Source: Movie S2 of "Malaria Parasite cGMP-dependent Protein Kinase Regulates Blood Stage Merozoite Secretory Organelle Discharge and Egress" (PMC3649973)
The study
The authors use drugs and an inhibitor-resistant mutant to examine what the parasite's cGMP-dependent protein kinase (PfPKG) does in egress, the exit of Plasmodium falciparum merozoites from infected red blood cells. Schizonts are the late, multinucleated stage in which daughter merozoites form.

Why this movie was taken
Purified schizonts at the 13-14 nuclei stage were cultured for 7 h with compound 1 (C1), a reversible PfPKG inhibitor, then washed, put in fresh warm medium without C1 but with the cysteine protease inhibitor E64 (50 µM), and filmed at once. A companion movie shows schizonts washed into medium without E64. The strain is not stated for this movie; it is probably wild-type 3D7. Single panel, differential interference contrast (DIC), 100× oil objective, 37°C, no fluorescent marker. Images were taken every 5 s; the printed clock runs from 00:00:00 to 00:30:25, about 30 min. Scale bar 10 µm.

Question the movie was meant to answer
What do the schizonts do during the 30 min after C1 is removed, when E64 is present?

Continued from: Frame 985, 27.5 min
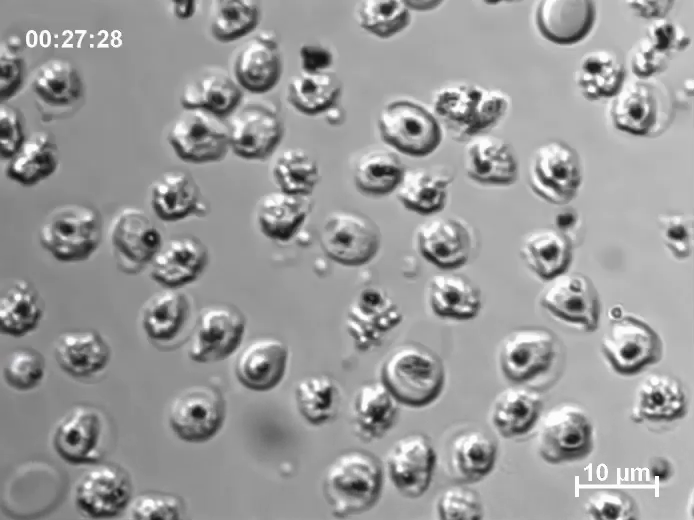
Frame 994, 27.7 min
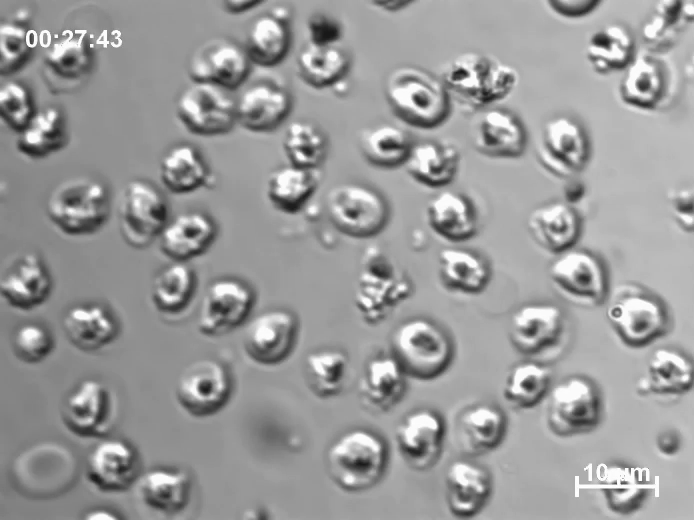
The schizonts show no new step toward egress in these 15 seconds. Between 27:33 and 27:43 the whole field shifts together and the focus changes, so the smoother, brighter look that all the cells take on at once is not swelling, vacuole breakdown or a synchronous response to C1 removal.

The responder just below the centre moves with its neighbours and still holds its merozoites as one lobed cluster with haemozoin at the edge. A displacement that carries the cluster as a unit without scattering it fits merozoites held by a collapsed host membrane under E64, or adhering to one another; the blur leaves the two possibilities open. No host membrane visibly opens in the others.

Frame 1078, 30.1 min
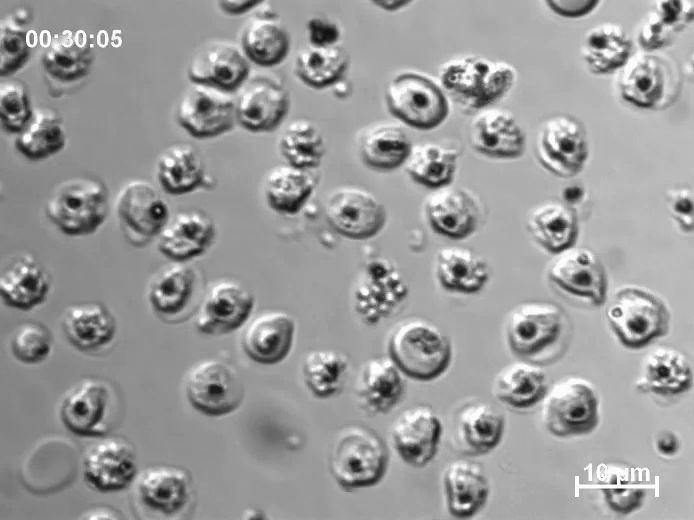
The one clear responder still holds its merozoites together nearly six minutes after it became a grape-like cluster. The bodies remain distinct and keep jostling without leaving, with haemozoin at one edge. As focus returns, a faint arc is visible just outside them on one side. That strengthens the case for vacuole breakdown followed by a block at host membrane opening, as expected with E64, although a complete membrane is not resolved and adhesion remains possible.

No second schizont clearly follows. Many look more granular from about 29:45, but focus returns across the whole field then, so this is not sudden segmentation; it shows that many probably already contain well-formed merozoites. Others keep pale host-cytoplasm crescents, suggesting intact vacuoles. The round schizont near the bottom moves against its neighbour and away again, ending with a host rim visible, which fits rolling.

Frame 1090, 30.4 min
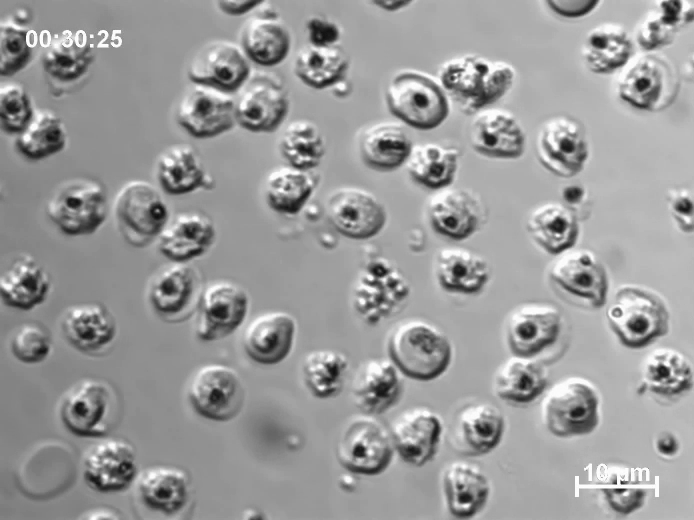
The schizont population ends the movie mostly unruptured, with the one clear responder still holding its merozoites in a grape-like cluster more than six minutes after it formed. The merozoites jostle beside the haemozoin, and a faint arc outside them may be the remaining host membrane. This sustained grouping fits vacuole breakdown with E64 blocking the final opening of that membrane, although adhesion between merozoites is not excluded.

The round schizont near the bottom moves back against its granular neighbour while keeping a pale host rim, so its vacuole has probably not broken down. The small body below it had settled there more than ten minutes earlier and is only uncovered again as the cell moves, so it was not released now. The tailed schizont and the round one at the lower left only turn.

One responder is probably a minimum: vacuole breakdown in the strongly granular, rimless cells could go unnoticed in DIC. What this movie shows directly is an uneven response to C1 removal, with no merozoites seen scattering.

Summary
Merozoites develop inside two barriers, the vacuole membrane and the host red cell membrane. In other work, PfPKG triggers SUB1 release, which leads to vacuole rupture before host cell opening; E64 selectively blocks that last opening and also delays vacuole rupture [PMC5500368]. C1 holds the first step.

For about 23 minutes no schizont clearly broke its vacuole. The cells rolled, and many outline changes were reversible; several kept pale crescents, probably host cytoplasm outside an intact vacuole. Some schizonts did change lastingly inside: merozoite-sized bodies appeared within seconds to half a minute in one near the right edge (about 2:00), one near the lower-left corner (about 7:25) and the upper cell of the stacked pair (about 9:30). Their outlines did not collapse, and focus was steady, so this is probably merozoite separation or a turn; quiet vacuole breakdown is not excluded.

Between 23:19 and 23:30 one schizont below the centre lost its host-cytoplasm zone and its merozoites stood out. By 24:06 they were a grape-like cluster with haemozoin at one edge, jostling but not leaving, to 30:25. This fits vacuole breakdown followed by an E64 block. A thin outline around the bodies, later a faint arc, is probably the host membrane.

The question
After C1 removal with E64 present, no merozoites are seen scattering in 30 min. One schizont clearly converts into an enclosed cluster of discrete merozoites and stays so for over six minutes. Others become coarsely beaded without collapsing, and several keep host-cytoplasm crescents to the end. In the companion movie without E64, the first schizont scatters between 7:35 and 7:55, many have by 16:30, and egress is nearly complete by the end. One schizont there goes through the same loss of two compartments and scatters well within a minute. The comparison supports parasites resuming egress and stopping before final escape when E64 is present. It does not show how many broke their vacuoles, or that PfPKG drove the change; E64 alone is the named difference, but these are single fields. Frames corrupted at 2:45 and about 27.4 min add nothing.

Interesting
First, schizonts switch from smooth to beaded abruptly, yet stay compact for many minutes. Compact beaded cells also precede bursting without E64, so beading probably marks finished segmentation rather than vacuole breakdown. Confidence is moderate, as a turn can also expose a lobed face. A fluorescent vacuole membrane marker, SUB1-substrate blots and C1-maintained controls would test it.

Second, in the responder the smooth host zone vanished and the merozoites became distinct in the same interval of about 10 s; their order cannot be told at this frame rate. Vacuole rupture and host membrane permeabilisation may be one coupled event, as phalloidin entry suggests in other work [PMC5500368]. I am fairly sure of the timing, less of the cause. Faster imaging of phalloidin entry with vacuole and host membrane markers would test it.

Third, two smooth schizonts, one above and one below the responder, have bar-like or scattered haemozoin instead of a compact mass, and show no clear merozoites through 30:25; in a smooth teardrop cell the haemozoin keeps shifting inside a steady outline. They may be less mature or damaged. Confidence is low with three cells. Nuclear staining and longer imaging, with pigment form scored against outcome, would test it.

